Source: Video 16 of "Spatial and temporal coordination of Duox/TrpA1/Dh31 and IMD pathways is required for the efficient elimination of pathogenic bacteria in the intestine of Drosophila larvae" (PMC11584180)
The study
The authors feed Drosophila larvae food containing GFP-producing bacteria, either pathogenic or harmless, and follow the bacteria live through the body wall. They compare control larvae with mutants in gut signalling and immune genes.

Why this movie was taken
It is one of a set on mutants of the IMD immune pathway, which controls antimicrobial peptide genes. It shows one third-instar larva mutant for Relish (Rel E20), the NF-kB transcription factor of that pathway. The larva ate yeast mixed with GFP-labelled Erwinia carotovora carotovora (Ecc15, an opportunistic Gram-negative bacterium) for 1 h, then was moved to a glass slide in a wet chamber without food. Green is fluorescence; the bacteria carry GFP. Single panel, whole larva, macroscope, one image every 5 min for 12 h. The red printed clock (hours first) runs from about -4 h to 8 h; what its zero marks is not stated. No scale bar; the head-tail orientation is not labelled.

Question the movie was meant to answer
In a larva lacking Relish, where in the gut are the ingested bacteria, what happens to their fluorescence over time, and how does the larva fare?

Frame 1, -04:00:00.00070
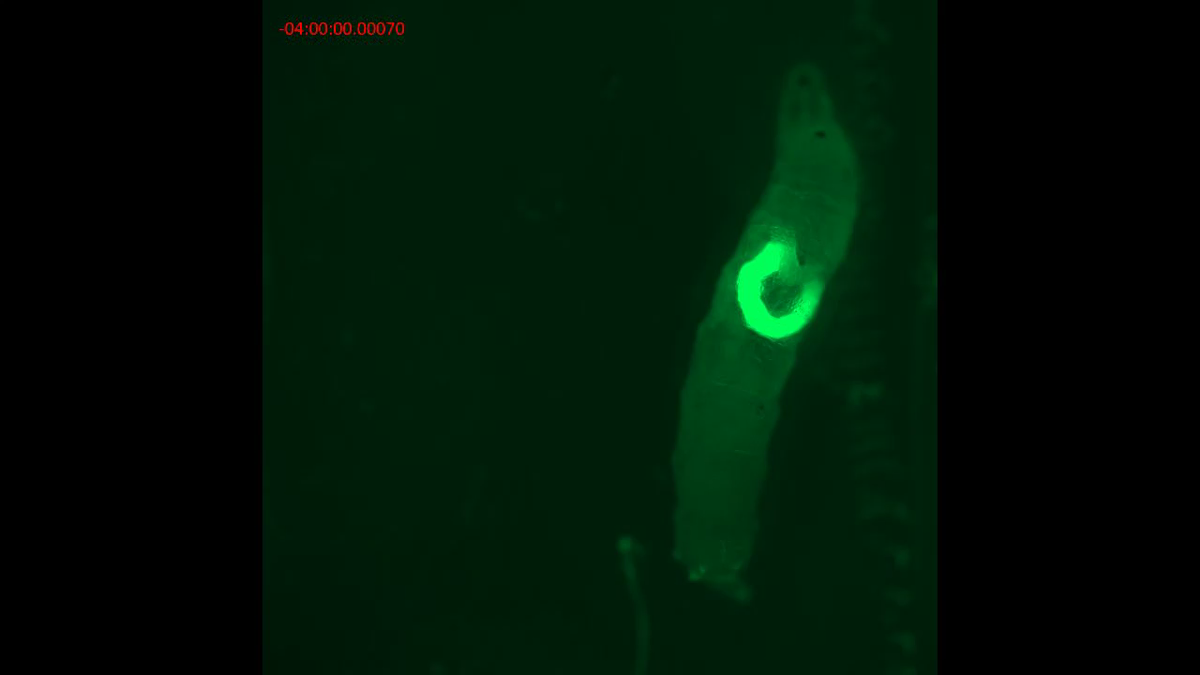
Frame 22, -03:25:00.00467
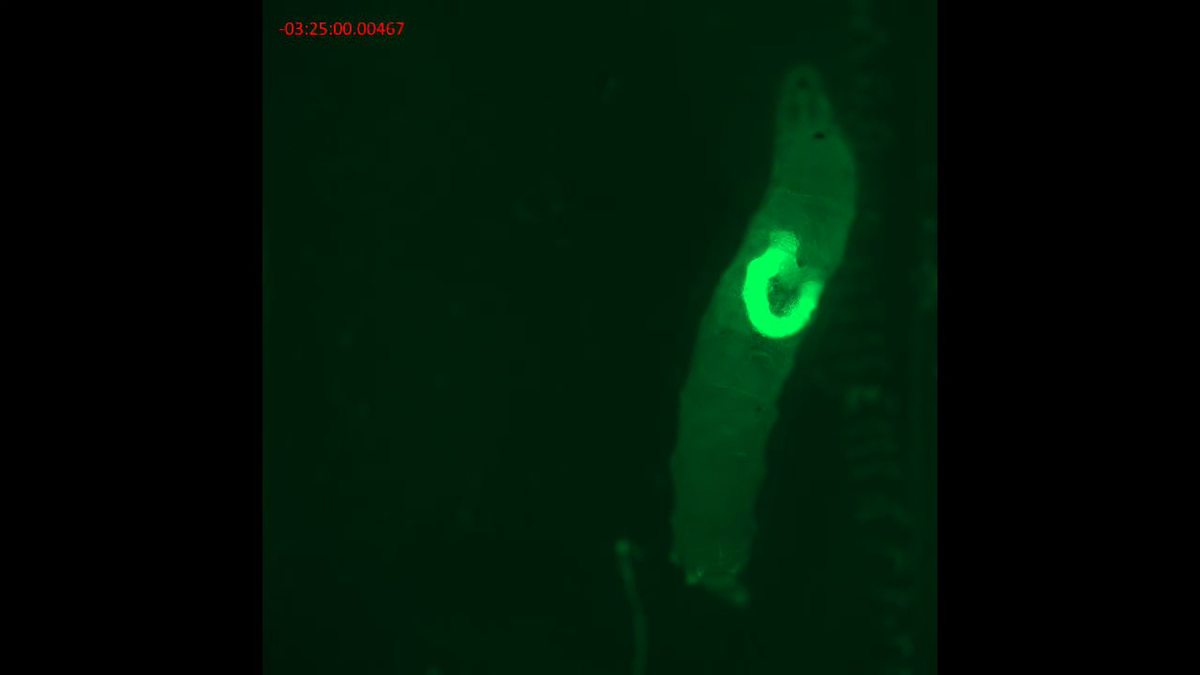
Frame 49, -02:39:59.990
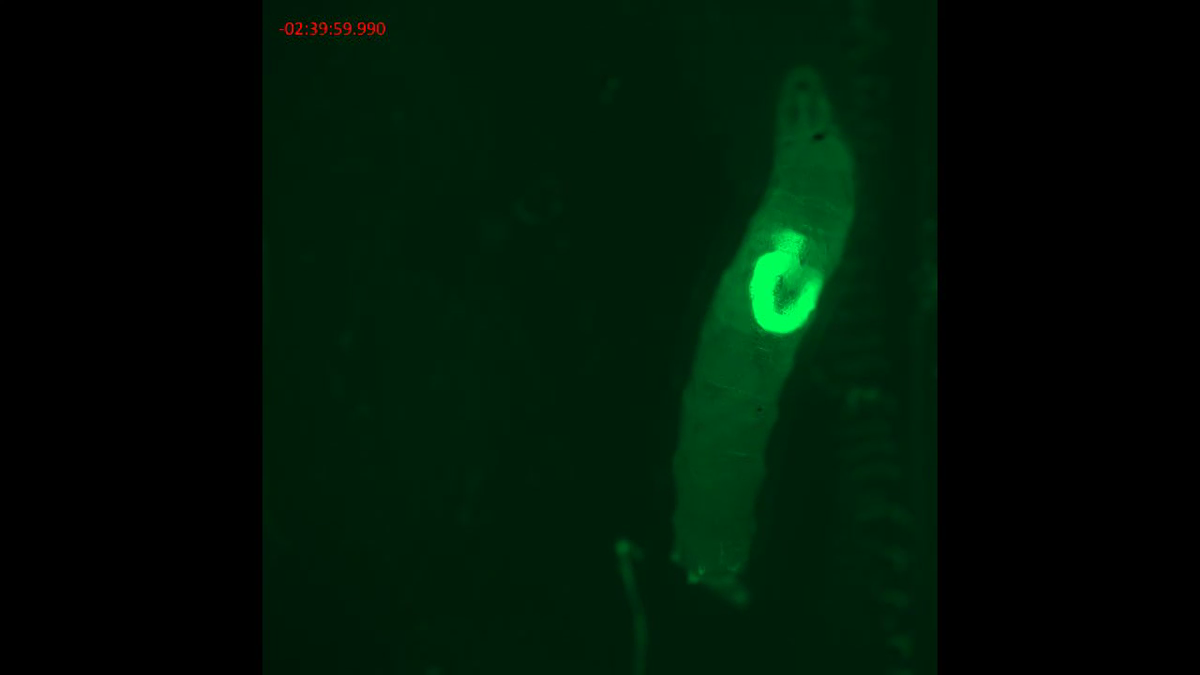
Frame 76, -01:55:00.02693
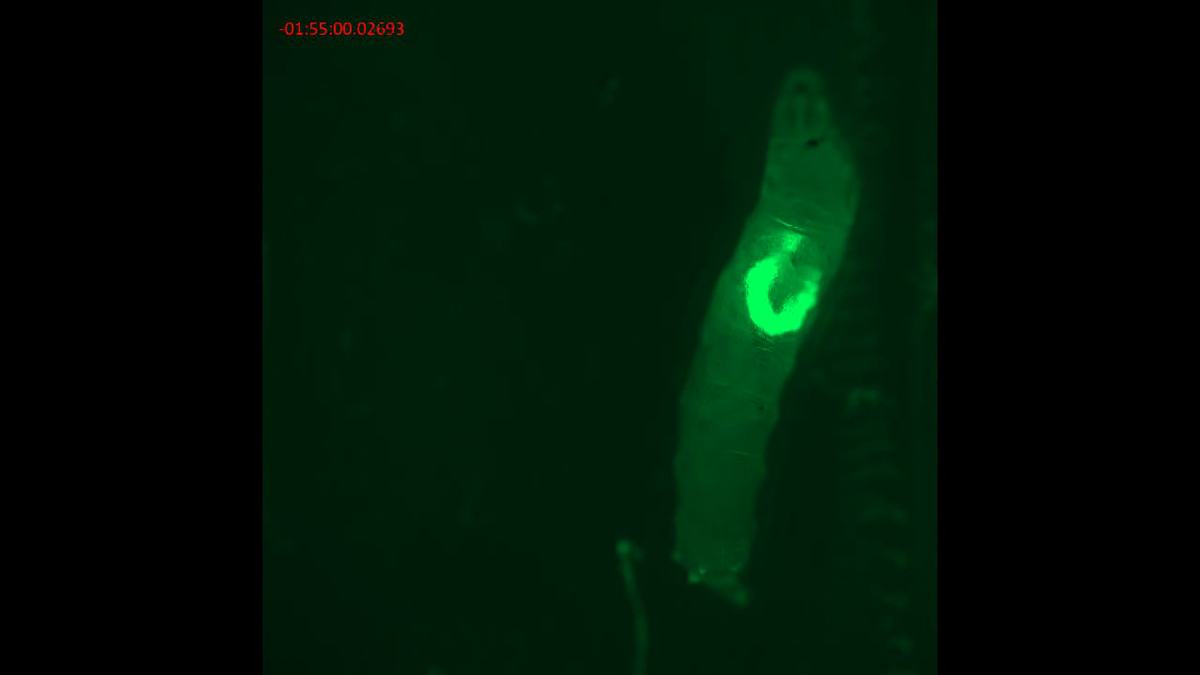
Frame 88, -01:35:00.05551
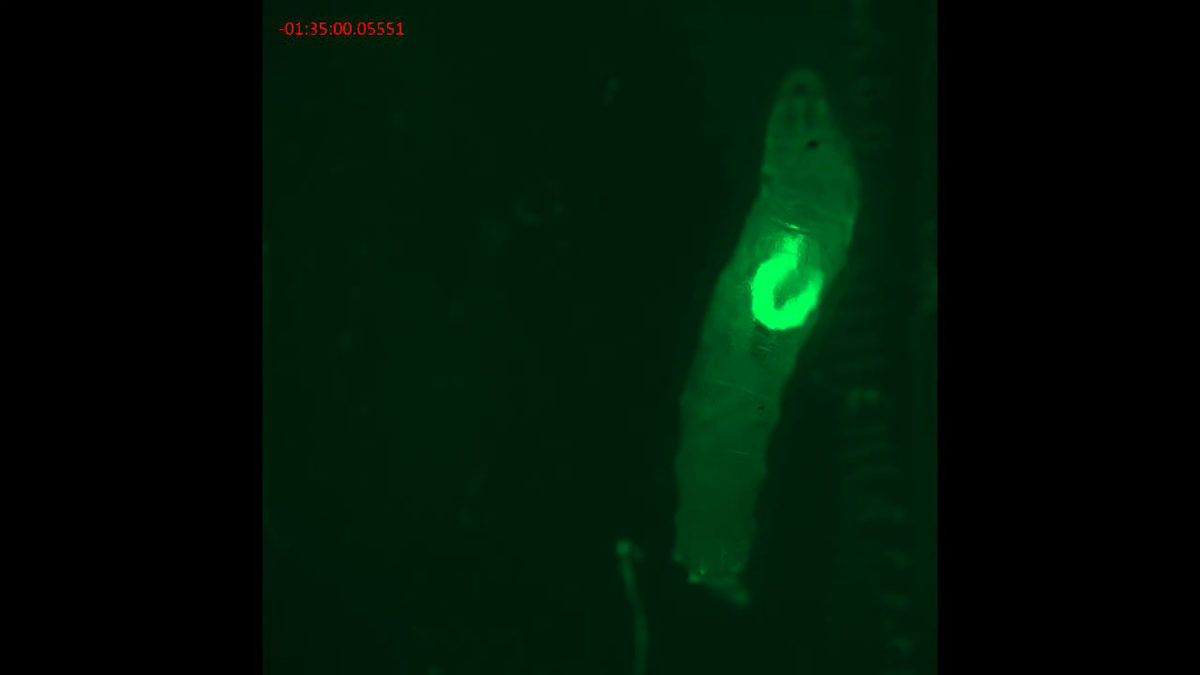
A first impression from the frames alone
Relish-mutant gut keeps Ecc15 in one anterior segment for 12 h without losing its fluorescence. Seen: the same segment stays intensely fluorescent from -4:00 to 8:00, and no GFP-filled stretch appears behind it. Known from the same study: a control larva also holds Ecc15 anteriorly but loses the bright signal within about two and a half hours. Inference: holding the bacteria and clearing them are separable, and only clearance needs Relish-driven genes, probably antimicrobial peptides. Limits: one larva, a saturated signal, and GFP that can outlast living bacteria.

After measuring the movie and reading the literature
Relish-mutant larva traps gut bacteria but keeps them
One fly larva without the immune gene Relish still holds swallowed Erwinia in the front of its gut, but the bacterial glow that one filmed normal larva loses in about two and a half hours stays bright for 12 hours, the last half of it after the larva has stopped moving; the source paper already reports this.

A larva that swallows Erwinia normally traps the bacteria in the front of its gut and then loses them. This film asks what happens without Relish, the factor that switches on antimicrobial peptide genes. Two limits come first: it is one larva, and the strict result does not repeat in the three other IMD-pathway movies measured.

In this larva the observation holds. The glowing loop keeps its place, and its bright area shrinks by only 15%. Total excess signal is unchanged when the larva stops moving, at about 5.3 h, and about 21% lower at 11 h; saturation makes that a minimum. No bright gut stretch appears behind the loop, though the same test finds such stretches in other mutants. Background and debris are steady. The filmed control loses its signal by 2.5 h while still moving, by a measure that does not depend on where the larva lies.

Only the first five hours therefore test active holding and clearing. Afterwards the larva is presumably dead, and its tail brightens; leakage and a drying corpse are not distinguished.

Across movies, all four IMD mutants begin with an anterior loop and none vanishes as the control does. But only this one keeps at least half its signal in one place for 12 h. PGRP-LE falls to 0.23 and Dredd to 0.18, with a second limb filling in Dredd; the Relish larva fed Bacillus thuringiensis glows throughout its body. The PGRP-LC montage also shows anterior fading and a brighter tail.

The interpretation, that holding is Relish-independent and clearing Relish-dependent, is supported by the authors' groups rather than by this film. Blockage after feeding matches controls; most mutants die; colony counts rise in Relish mutants and in larvae lacking 14 peptides, and fall in controls. A Diptericin reporter is active around trapped Bacillus, though also elsewhere. What is not tested: viability in the filmed larva, gut-specific action, and holding beyond the scored time. Control colony counts at four hours still equal the mutants', so GFP is not a colony count.

None of this is new. The video legend, a montage of this very film, the Results, Figure 7 and the model in Figure 8 state it. An earlier study had shown another bacterium resident in the larval anterior midgut and limited by IMD. The loose end, whether killing also helps keep bacteria confined, rests on two of four single-larva movies and is confounded by death. The finding is real, correctly read for this larva, and already published.

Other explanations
1. Death stops the gut and freezes the GFP in place: about 10% as the sole cause. For: the last 6-7 h are after immobility. Against: excess signal is 1.02 at the end of movement at 5.3 h, when the moving control has been at 0 since 2.5 h; and dead or immobile PGRP-LE and Dredd larvae lose signal, so death does not by itself preserve it.
2. GFP outlasts dead bacteria, or saturation hides a fall: about 8% as the whole explanation. For: saturation; control CFU and GFP need not coincide. Against: the >150 area is not falling before immobility (4,447 to 4,818 px at 5.3 h) and Rel CFU rises.
3. Different start time or dose from the control: contributes perhaps 15%, below 5% as sole cause. For: clock zero unknown; Rel CFU at 1 h looks higher than control. Against: control is lost by 2.5 h, mutant not in 12 h.
4. Exposure or lamp artefact: below 2%; flat background and debris.
5. Late tail signal is leaked bacteria or GFP (about 40%) rather than autofluorescence or drying of the dead larva: unresolved; begins after immobility, stays below 150 in hourly samples.

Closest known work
PMC11584180 (source, opened): same larva, same reading, plus blockage, survival and CFU groups. Nothing in the finding is left as new.
PMC4503695 (opened): Y. pestis GFP held in the anterior midgut of fly larvae; imd mutants carry slightly higher loads of wild-type Y. pestis and much higher loads of its phoP mutant. Same: anterior niche, IMD limiting load. Differs: bacterium, imd not Relish, not lethal in the larvae described, no live film of clearance.
PMC6138423 and PMC4699737 (abstracts only): ROS/TRPA1/DH31 expulsion of gut bacteria; differ in outcome.
PMC2933646 (abstract only): DH31 cells at the larval midgut junction.

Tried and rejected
Splicing: only repeated frames. Lamp or scaling drift: flat background and debris. Posterior filling missed by threshold: same test detects Dredd and Rel+Bt. Control loss as a fixed-ROI motion artefact: rejected by the body-wide measure. General claim that IMD mutants keep full signal in one segment for 12 h: rejected, 1 of 4. Whether the tail signal is bacteria: undecided. Literature searches gave no earlier Relish larva with Ecc15 persistence; search limited to titles and abstracts.

